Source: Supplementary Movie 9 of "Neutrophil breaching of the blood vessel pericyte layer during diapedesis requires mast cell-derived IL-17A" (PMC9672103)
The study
The authors use confocal intravital microscopy of the cremaster muscle in anaesthetised male mice to follow neutrophils in the walls of inflamed post-capillary venules, in relation to endothelial cells (ECs), pericytes and perivascular mast cells, and test the role of the cytokine IL-17A.

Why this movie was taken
It belongs to the IL-17A blocking experiments. A LysM-EGFP-ki; α-SMA-RFPcherry-Tg mouse was given TNF (300 ng) locally together with a blocking anti-IL-17A antibody, and imaged from 2 h later. The on-screen label says only "TNF (2 hours)"; the antibody treatment comes from the file order and the movie list. Green: neutrophils (bright GFP). Magenta: pericytes and smooth muscle cells (RFP). Dark blue: EC junctions (anti-CD31). Cyan: mast cells (anti-CD117). Single panel, 3D view from z-stacks; the viewpoint and zoom change between luminal and interstitial views. Scale bar 20 µm at the start, 5 µm at the end. The printed clock reads 0:28:00 in the first frame and 1:45:00 in the last, apparently h:min:s.

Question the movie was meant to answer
How does a neutrophil move in relation to the venule wall and the mast cells when IL-17A is blocked?

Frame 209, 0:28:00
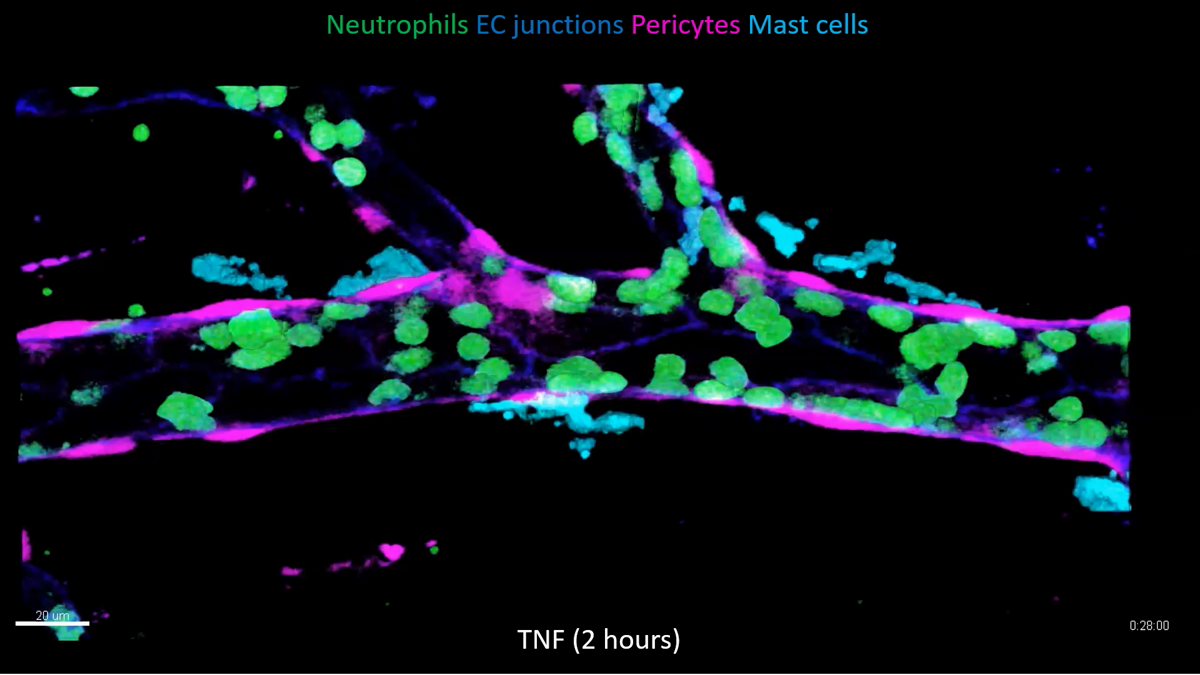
A post-capillary venule joined by two side branches has recruited many neutrophils in response to TNF. CD31 outlines the junctions of the endothelial lining, α-SMA-expressing pericytes form an incomplete sheath around it, and CD117-labelled mast cells sit against or just outside that sheath.

In other work, TNF makes endothelial cells display selectins, ICAM-1 and chemokines, so passing neutrophils roll, arrest and crawl. They then cross the endothelium, mostly at junctions, crawl along pericytes beneath it, and leave through gaps between pericytes. Mast cells can release mediators next to this route. Blocking IL-17A asks whether that cytokine is needed for any of these steps, particularly the final passage through the pericyte layer.

At this point recruitment is well advanced but exit looks limited: neutrophils crowd the main venule and one branch, while the surrounding tissue holds almost none. Some are rounded, while others lie stretched along the wall, as firmly attached or crawling cells would. Several gather along the wall facing a mast cell on its outer side, a natural place to watch for exit. One still frame cannot show whether these cells are in the lumen or already beneath the endothelium, nor whether the antibody is what keeps them in the vessel.

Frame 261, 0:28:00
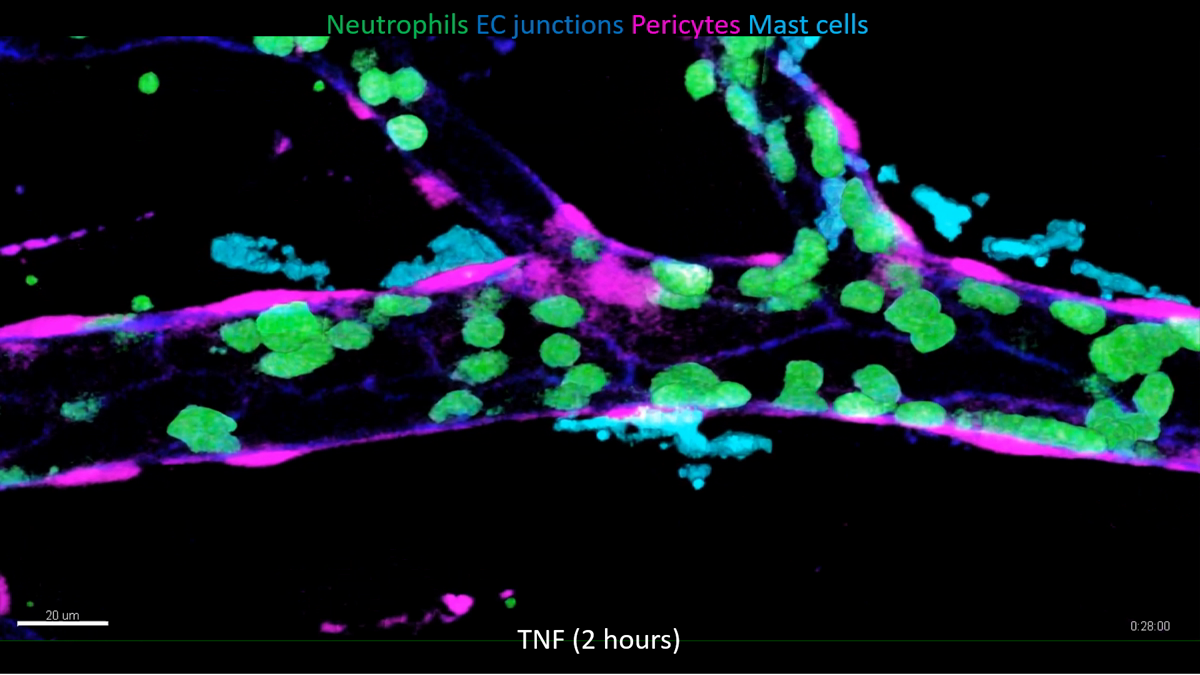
No biological time has passed: the clock still reads 0:28:00, and every neutrophil, pericyte and mast cell keeps its place relative to its neighbours while the view closes in. The unchanged positions therefore say nothing about whether neutrophils are arrested or whether blocking IL-17A has slowed them.

The closer view does show more of the setting for exit. A cluster of neutrophils lies against the inner side of the wall where a mast cell spreads along the outside, with only a thin line of α-SMA and CD31 signal between them. Farther along the same wall, neutrophils line up end to end beside a thick pericyte body. That arrangement would fit cells crawling beneath the endothelium along pericytes, but cells adhering in the lumen could look the same from this angle. A luminal view, or movement across the CD31 junctions, would be needed to tell them apart.

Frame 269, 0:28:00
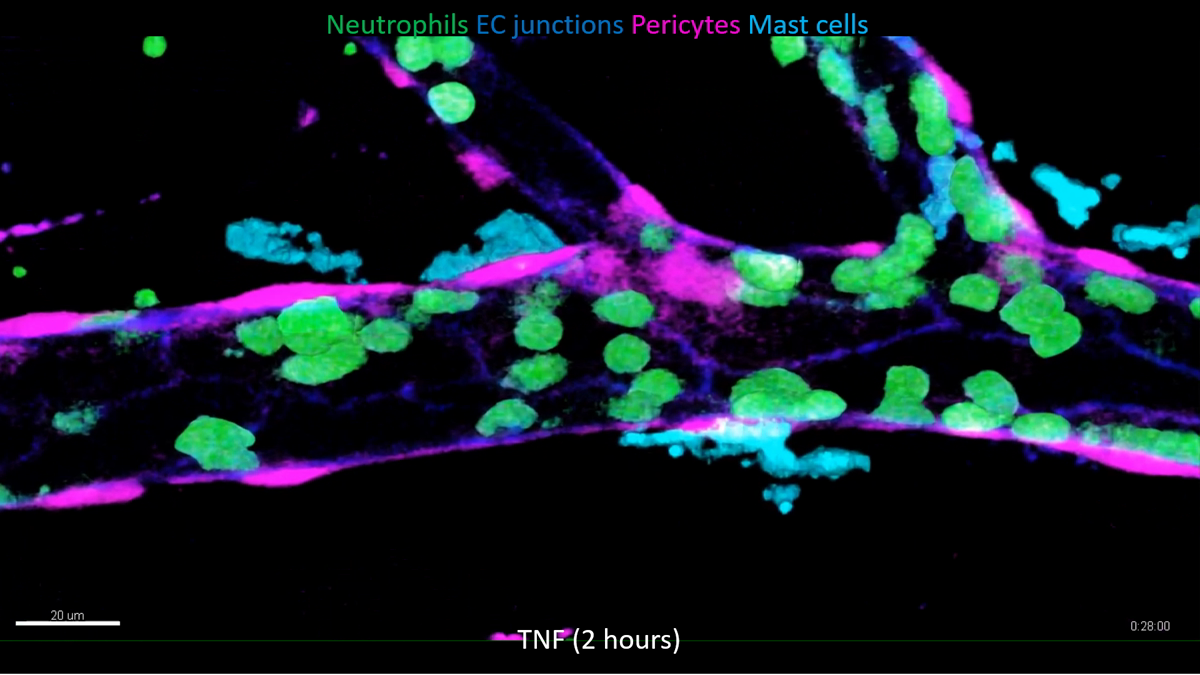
The neutrophils have had no time to move: the clock still reads 0:28:00, and every cell keeps its neighbours as the view closes in further on the venule wall beside the mast cell. This is still the starting arrangement, and it cannot show any effect of blocking IL-17A.

The closer view adds one detail about attachment. Just along the wall from the mast-cell-facing cluster, one neutrophil spreads a broad base against the CD31- and α-SMA-labelled wall while its narrower body stands into the vessel. That shape would suit a cell adhering from the lumen, where a wide contact helps resist flow, or one that has begun to push beneath the endothelium. Two overlapping neutrophils could look the same. No neutrophil near this mast cell can be seen outside the pericyte sheath.

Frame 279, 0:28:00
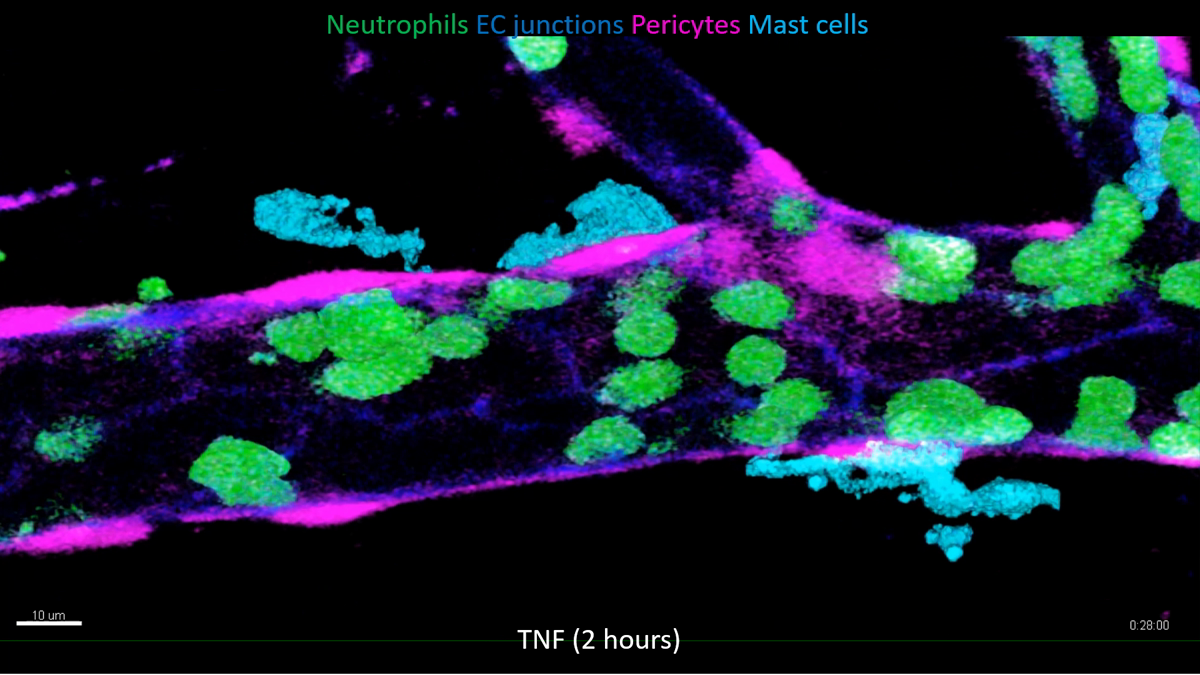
The clock still reads 0:28:00 and every neutrophil keeps its neighbours, so the system has not advanced. The closer view cannot yet show whether blocking IL-17A changes crawling or exit.

It does show that the wall differs between mast cells. Beside the mast cell facing the neutrophil cluster, the α-SMA layer is thin. On the opposite wall, a mast cell sits over a thick pericyte body, with a single elongated neutrophil along the inner side. In other work, neutrophils leave through gaps or thin regions of the sheath, so local pericyte cover may matter as much as mast cell proximity, though here that is a guess.

Farther along that opposite wall, a small rounded LysM-EGFP-positive body, about half a neutrophil's width, lies just outside the sheath, with fainter EGFP signal in the wall beneath. It could be the leading part of an exiting neutrophil or a separate fragment; only movement would tell.

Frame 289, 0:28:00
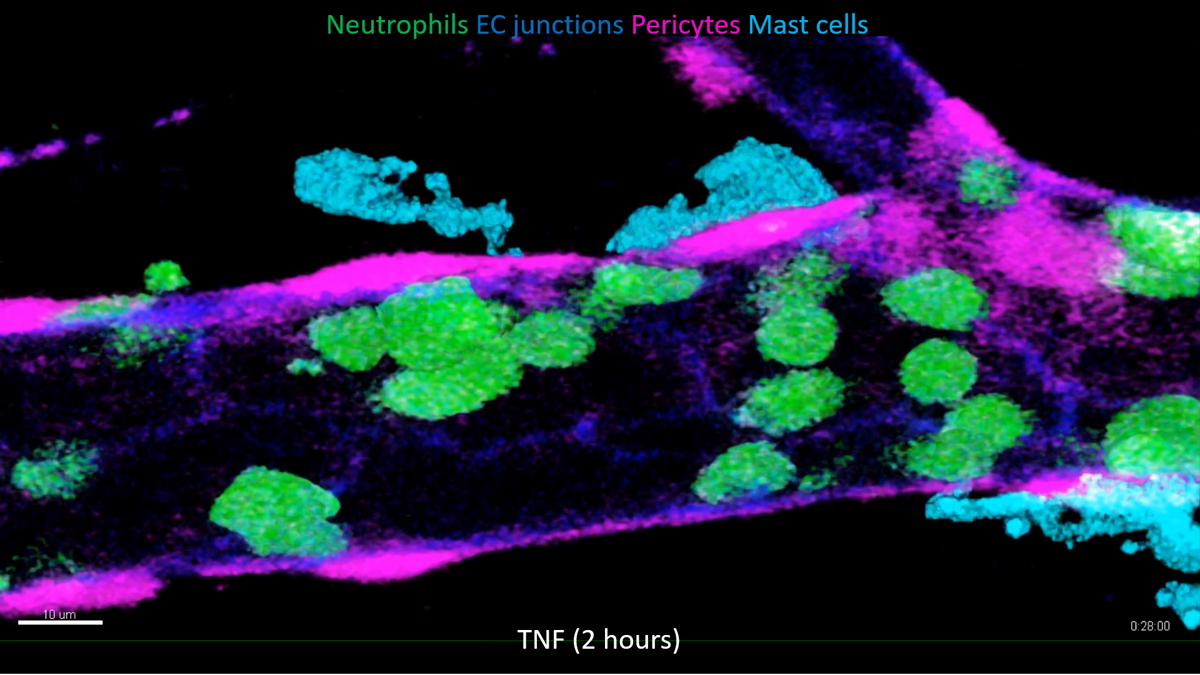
One neutrophil is probably already part-way through the pericyte layer, although the system has not advanced: the clock still reads 0:28:00 and the neutrophils keep their places.

The small LysM-EGFP-positive body outside the sheath sits over a stretch of wall where α-SMA is thin and CD31 stands out, between two thick pericyte bodies. Fainter EGFP signal lies within and just inside that same stretch. This is what a neutrophil squeezing through a pericyte gap could look like. A still view cannot rule out a separate fragment, but an uncropped recording of the same venule (Supplementary Movie 8) supports exit: the authors mark this site as pericyte passage, and the outer body grows there from a tiny tip at about 0:22 to several micrometres across by 0:28. IL-17A blockade therefore does not stop every neutrophil in this vessel from leaving.

Along the same wall, several neutrophils cluster under a thick pericyte body, and the two mast cells outside are set differently: one reaches the sheath by a thin extension, the other lies broadly against it. Whether either position matters for where neutrophils go needs movement to tell.

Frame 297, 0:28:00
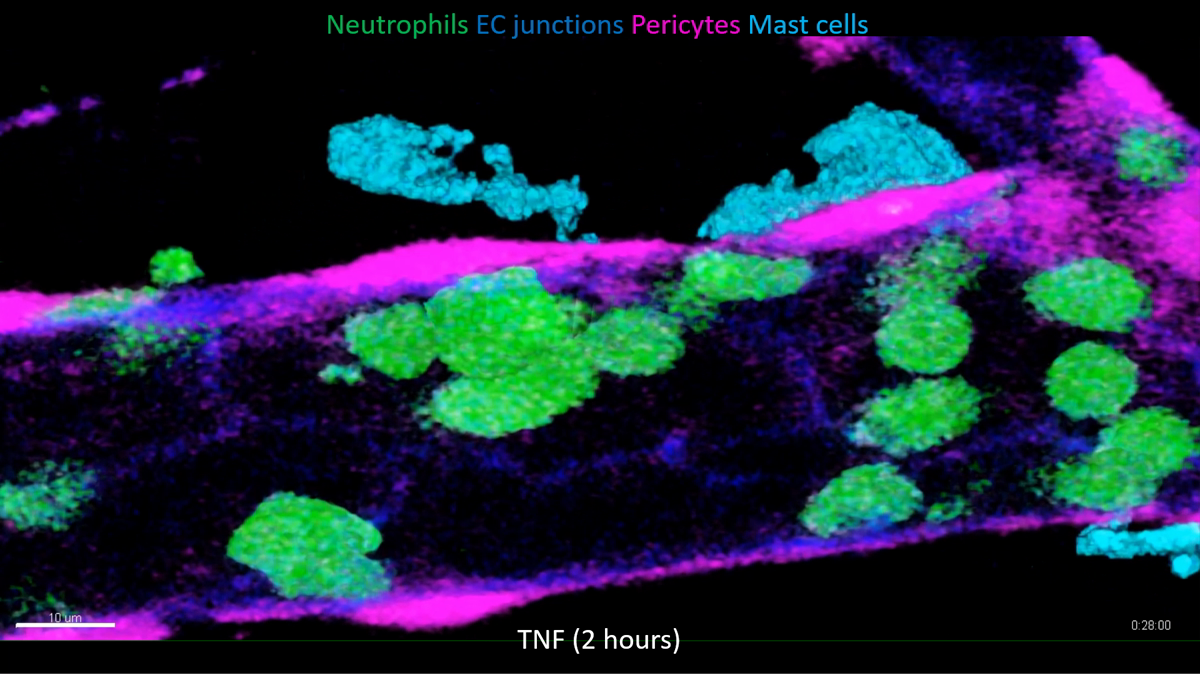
The system has not advanced: the clock still reads 0:28:00, and the neutrophils keep their shapes and neighbours as the view closes in.

The closer view picks out a second place to watch. An elongated neutrophil lies along the inner side of the wall where the sheath narrows between two thick pericyte bodies, close to the tip of one mast cell and not far from the extension of the other. Its flattened shape would suit a cell crawling along the endothelium or already beneath it, but this view cannot separate the two. If thin pericyte cover and mast cell mediators both favour exit, as guessed earlier, this neutrophil is well placed, yet none of its EGFP signal is seen outside the sheath. It contrasts with the neutrophil farther along the wall, whose small EGFP-positive outer body is probably already through a pericyte gap, at a site that lies farther from either mast cell.

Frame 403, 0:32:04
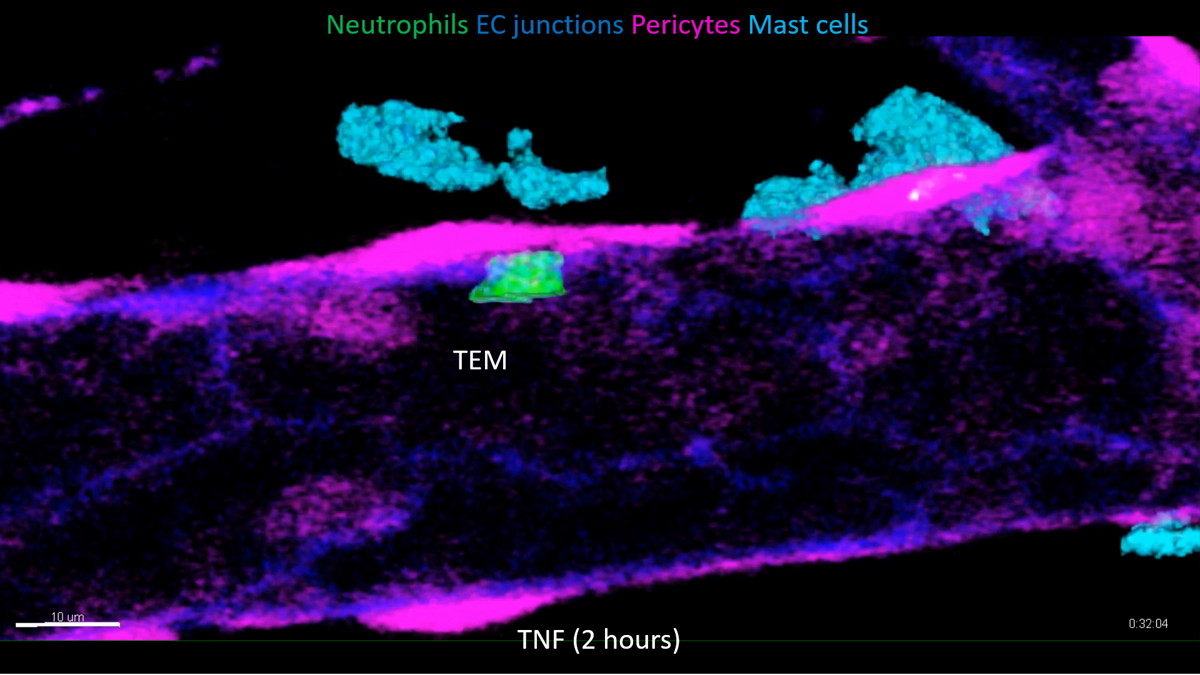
One neutrophil from the cluster beneath the thick pericyte body is now crossing the endothelium, the step marked TEM. At about 0:28:30 its rear still hangs into the lumen while its front is anchored in the CD31-labelled lining. By 0:29:36 the front has spread into a foot about 8 µm wide against the pericyte layer, with a tapering body behind, and at about 0:31 a foot remains at the wall with only a small body and thin tail trailing into the lumen. Probably the leading part has spread beneath the endothelium and actomyosin contraction is drawing the rest through a junction.

The flat outline at 0:32:04 overstates that progress. Its straight lower edge is a digital cut: in the uncropped recording of the same venule (Supplementary Movie 8) a luminal neutrophil lies directly beneath the crossing cell at about 0:32:30, so the two touch and the cut separates them. In TNF-treated venules, crossing takes about 6 minutes (PMC6303217), so this cell is not clearly slow yet.

TNF-driven entry into the wall thus seems possible under IL-17A blockade. No EGFP of this cell lies outside the sheath. The other neutrophils have been hidden from the display; they did not migrate away.

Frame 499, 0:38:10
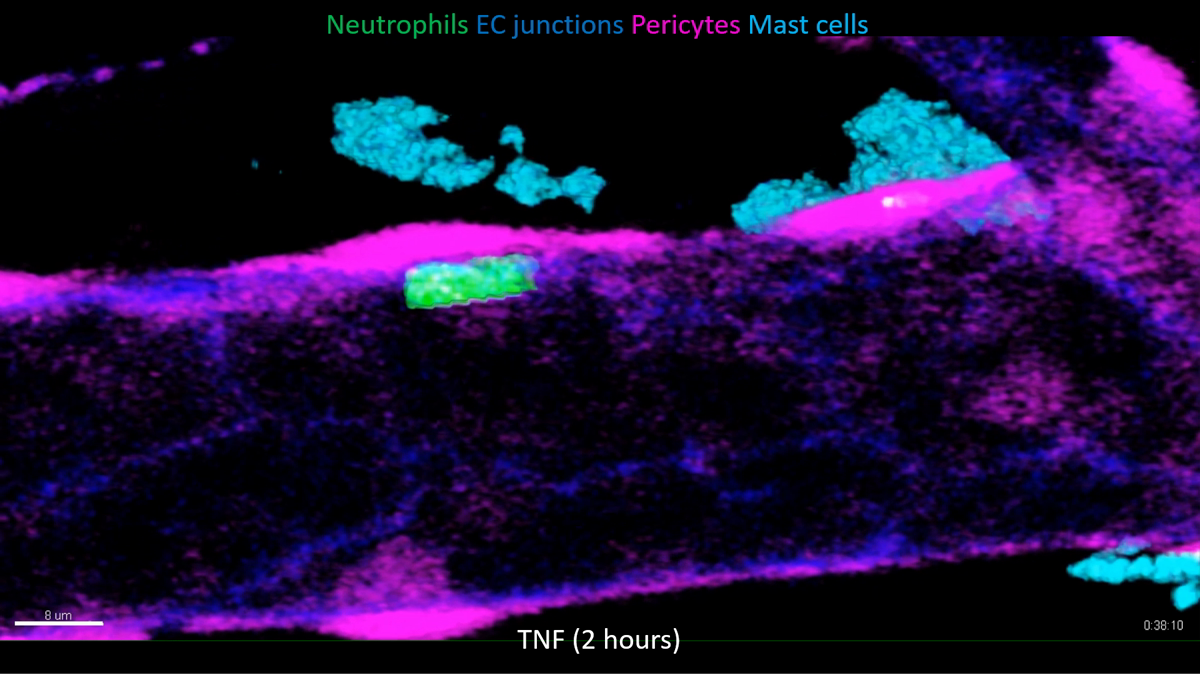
The marked neutrophil is still drawing its rear through the endothelium for most of this interval. From about 0:34 to 0:36:30 it is a compact cell about 9 µm long, with its outer part overlaid by CD31 signal beneath the thick pericyte and a blunt part still bulging into the lumen. Probably contraction is pulling the cell body through the junction after the front has already anchored outside it.

The low, stretched outlines at about 0:33 and again at 0:37–0:38, roughly 12–13 µm long, are not good evidence of spreading. Both have straight lower edges, and in the uncropped recording of the same venule (Supplementary Movie 8) a bright luminal neutrophil lies directly beneath the crossing cell at 0:33:19, 0:37:27 and 0:38:17. The cut probably keeps the top of that neighbour with the selected cell.

The part that fits a subendothelial neutrophil is the paler, CD31-overlaid strip against the pericyte. The sides of the sheath hold no EGFP from it, and the mast cells hardly change, so this cell has entered at least partly but has not begun to pass the pericytes.

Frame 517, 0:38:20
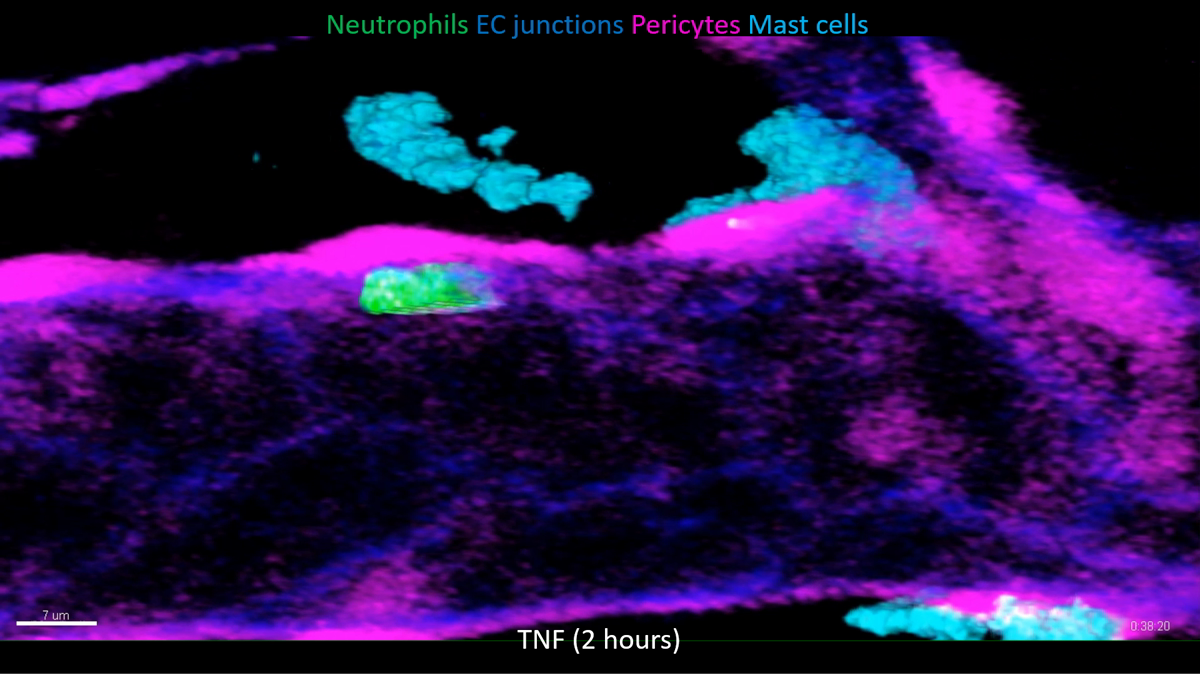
The neutrophil is at the same recorded moment as before. Stacks were taken about once a minute, and only the viewpoint turns here, so stillness over these 10 seconds is not an observation of a pause and says nothing about IL-17A blockade.

The turned view does help place the cell. Its end toward the side branch looks veiled by CD31 and α-SMA signal, while the opposite end stays bright. The veiled part fits a cell at least partly beneath the endothelium, pressed against the pericyte. The bright end may include the top of a luminal neighbour, cut off by the straight edge, and signal overlap in depth adds to the doubt.

The mast cell near the branch also shows faintly through the wall beyond its pericyte, so it probably wraps part of the venule's outer surface. Any mediators it releases could therefore reach a broader stretch of wall than the side view suggested. No EGFP signal of this neutrophil has passed the pericyte layer.

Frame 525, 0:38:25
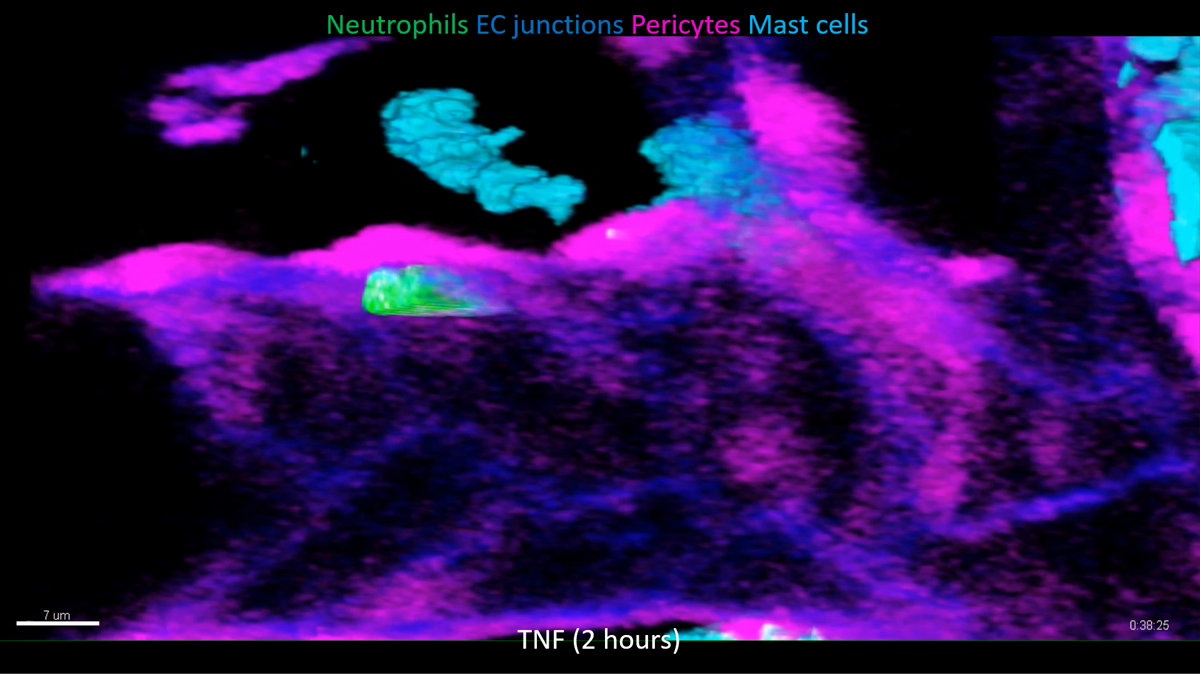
The neutrophil cannot be judged for crawling here, because the turning view still shows the stack recorded at about 0:38. Its place beneath the thick pericyte body and its length of about 12 µm are therefore the same measurement seen again.

The turn slightly strengthens the case for a subendothelial position: the end toward the side branch fades further behind CD31 and α-SMA signal, while the opposite end stays bright. Part of the cell may therefore lie under the endothelial lining, though overlap in depth and the cropped edges could also produce this.

The mast cell at the branch is now more hidden behind the wall, supporting its place in the angle between venule and branch. Another mast cell appears against a pericyte on the wall beyond the branch, so mast cells border several stretches of this vessel, not just the neutrophil's neighbourhood.

